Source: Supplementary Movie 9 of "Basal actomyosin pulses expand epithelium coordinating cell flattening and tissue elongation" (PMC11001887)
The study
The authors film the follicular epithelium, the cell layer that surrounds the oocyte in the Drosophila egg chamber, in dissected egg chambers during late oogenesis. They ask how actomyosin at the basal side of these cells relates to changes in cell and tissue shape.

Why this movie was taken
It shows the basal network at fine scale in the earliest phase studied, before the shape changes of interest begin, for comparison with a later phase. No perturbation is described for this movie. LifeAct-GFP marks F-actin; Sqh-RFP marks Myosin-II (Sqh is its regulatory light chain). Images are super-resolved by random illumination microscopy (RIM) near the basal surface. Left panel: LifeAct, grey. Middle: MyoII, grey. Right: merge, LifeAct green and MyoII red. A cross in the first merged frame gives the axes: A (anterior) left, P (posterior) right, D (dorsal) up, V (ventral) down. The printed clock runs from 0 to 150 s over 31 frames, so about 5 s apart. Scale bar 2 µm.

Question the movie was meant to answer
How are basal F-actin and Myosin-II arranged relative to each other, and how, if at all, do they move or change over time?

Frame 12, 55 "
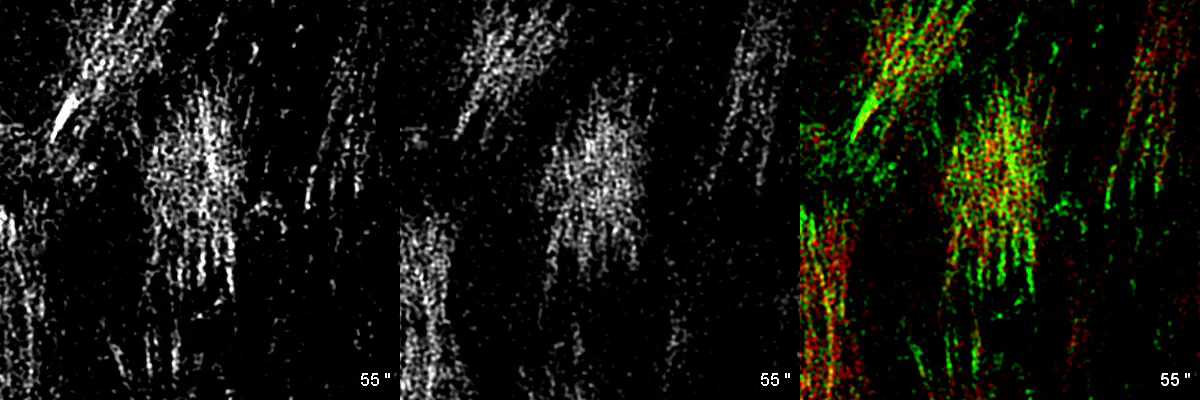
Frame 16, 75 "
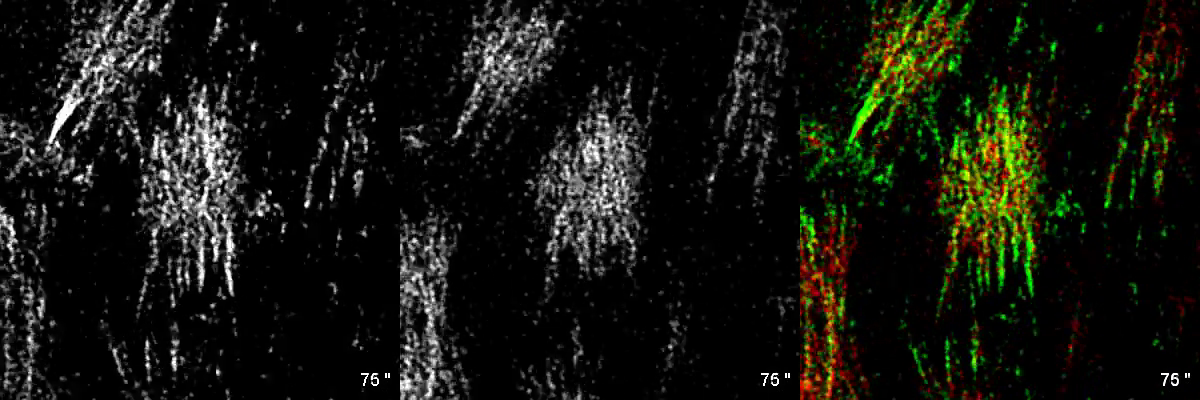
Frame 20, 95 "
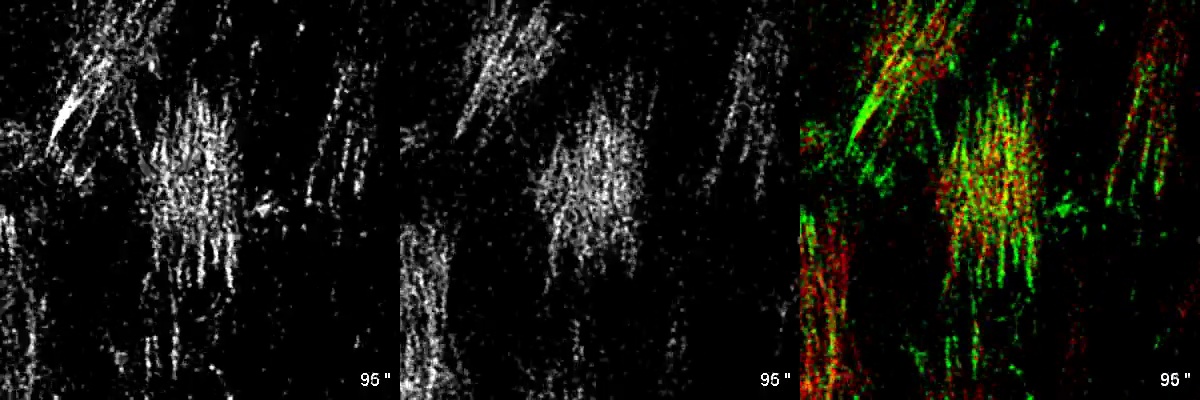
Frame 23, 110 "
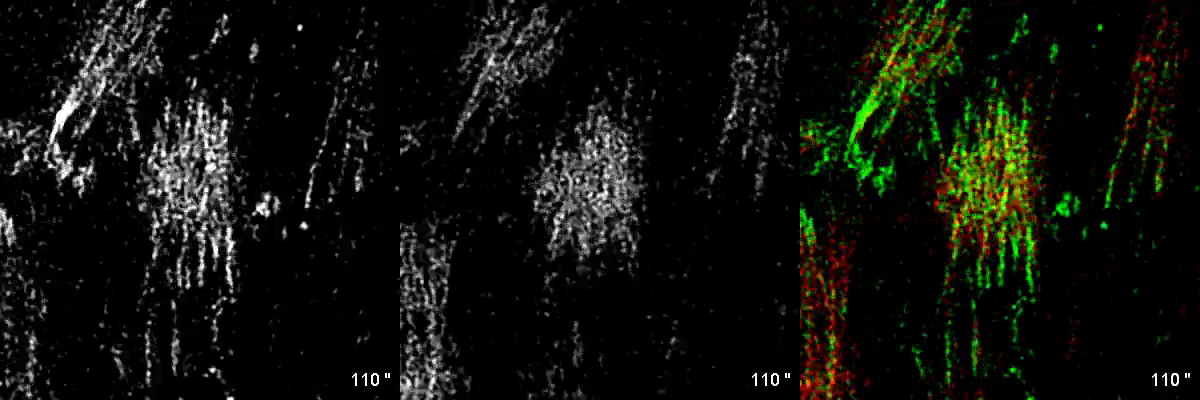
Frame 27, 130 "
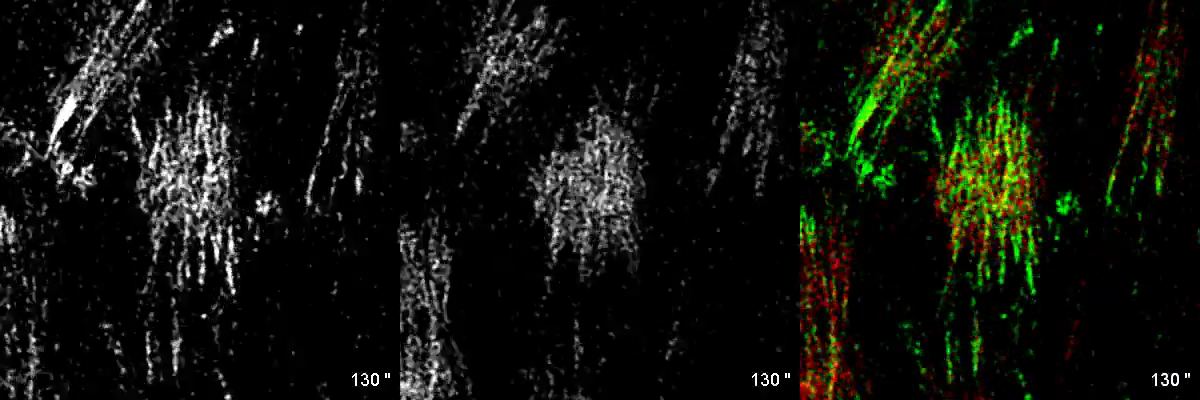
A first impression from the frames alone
Myosin-II zone gets shorter dorsal-ventrally and wider toward the anterior. The frames show the Sqh-rich zone changing from a tall block to a more rounded, broader mass, with Sqh filling the anterior flank from about 75 s while the LifeAct and Sqh patterns draw together dorsal-ventrally. Simple contraction of anchored parallel fibres explains the shortening but not the lateral gain of motor. Inference: this may be a small early case in which dorsal-ventral contraction goes with basal widening along anterior-posterior, or new fibres recruiting motor beside old ones. A roll of the basal surface in the thin plane is the main alternative.

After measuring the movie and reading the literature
Fibres shorten while motor share shifts sideways
In one of one fly follicle cells whose myosin patch seemed to widen, the basal fibres shortened by 4 to 7 percent with at most about 3 percent sideways stretch, and the wider look came mainly from actin and myosin holding up or rising on fibres at the anterior side while the rest faded.

What could not be shown comes first. The sideways shift is seen in one cell and did not repeat in the one other pre-wave super-resolved movie. A z-stack or membrane marker, needed to exclude a tilt of this cell, does not exist here.

The first reader saw the shape change correctly. The central Sqh zone shortens and its anterior edge advances. The question is whether the basal network widens, or whether signal only changes on fibres already present.

Tracking separates these. The bundle contracts along its fibres by about 6.5% in both channels, or 5% with smaller windows. Across the fibres the strain is +1.4% in Sqh (interval 0.3 to 2.6%) and +0.6% in LifeAct (interval includes zero). Synthetic widenings of 6 and 8% were detected. Slight widening is therefore possible in Sqh, but it is too small to explain an edge that moves by about 1.1 µm.

The brightness change is real but smaller than it looks. At mid-length the most anterior strip rises 2.3-fold in Sqh. Summed over the full length, after undoing motion, two anterior strips gain only 1.4- and 1.2-fold in Sqh, and 1.7- and 1.5-fold in LifeAct, while the Sqh core falls to about 0.7-fold. Bleaching and clipping would have lowered the anterior share, but they inflate the apparent shortening. So the rounded patch combines contraction, gathering of signal at mid-length, and a shift in which strands are bright.

Movie 11 repeats the contraction in its central bundle, -8.7% along and -1.5% across. Its central signal does not move sideways, and I withdraw my earlier reading that it moves posteriorly: a neighbouring bundle was fading. Neighbouring bundles in the main movie behave differently from each other: the upper-left shortens in both channels, the upper-right in Sqh only, and the lower-left lengthens slightly.

The paper already reports dorsal-ventral contraction for this movie and plots flow on what appears to be this cell. The nearest known result for the shift is inward travel of ROCK followed by Myosin in the same epithelium. What is left as new is one cell, one pulse, in which signal share moved sideways with at most about 3% stretch across the fibres. Recruitment is the likeliest cause, by inference; no mechanism was tested. No link to the later anterior-posterior expansion is supported. Interest is low.

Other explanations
1) True basal widening along AP. For: edge advance; Sqh across-strain +0.014, interval excludes zero. In AP axes the upper-left neighbour reads +0.042/+0.049, but its fibres are oblique (about 28 degrees) and in fibre axes it is +0.014 [-0.003,0.031] and -0.003 [-0.017,0.014]. Lower-left Sqh reads AP +0.044 but LifeAct -0.014. Against: too small to give the visible advance. Cell outline unseen. About 0.05 as the main cause.
2) Tilt of this one cell through the thin plane. For: anterior gain with posterior loss in both channels is what tilt predicts; the modest full-length Sqh gain makes it more plausible than I first said. Against: neighbours lack the tissue-wide pattern. Needs a z-stack; cannot be run. About 0.25.
3) Bleaching, clipping or compression. For: exaggerates shortening, lowers the half-maximum. Against: predicts loss at a dim flank. About 0.05 as the main cause.

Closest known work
Nearest: PMC5865161 (opened in passages). Basal ROCK starts at the junctional membrane and travels inward; Myosin-II flow follows by about 1 min. Same: the active zone moves within a cell during a pulse. Differs: centripetal, and the passages show no fibre-scale strain test. Left as new: one cell in which the signal share moves sideways with at most about 3% stretch across the fibres.
PMC11001887 (source, opened): same cell, DV contraction reported; sideways shift not described.
PMC7174421 (passages): DV network, oscillations, tissue-scale phase waves.
PMC5399299 (passages): adhesions control where medio-basal Myosin lies.
PMC7263567 (passages): Myosin accumulation goes with basal contraction.
PMC4759631 (passages): flapwing controls oscillation.
PMC3056411 (He 2010) not available.

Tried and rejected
Widening of the array as main cause: not supported, though Sqh leaves room for up to 2.6%. My first claim that Movie 11 shifts posteriorly: withdrawn. 'Flank doubles': narrowed to mid-length rows. Bleaching/clipping as cause of the rising flank share: rejected. Actin leading Myosin: half-rise frame 13 against 16, resampled difference 0-6 frames, not claimed. Whole-tissue tilt: not supported. Contraction is not general in the field: lower-left bundle DV +0.032/+0.022, upper-right shortens in Sqh (-0.047) but not LifeAct (+0.017), upper-left shortens in both. Movie 10 as control: mixed and uninterpretable.

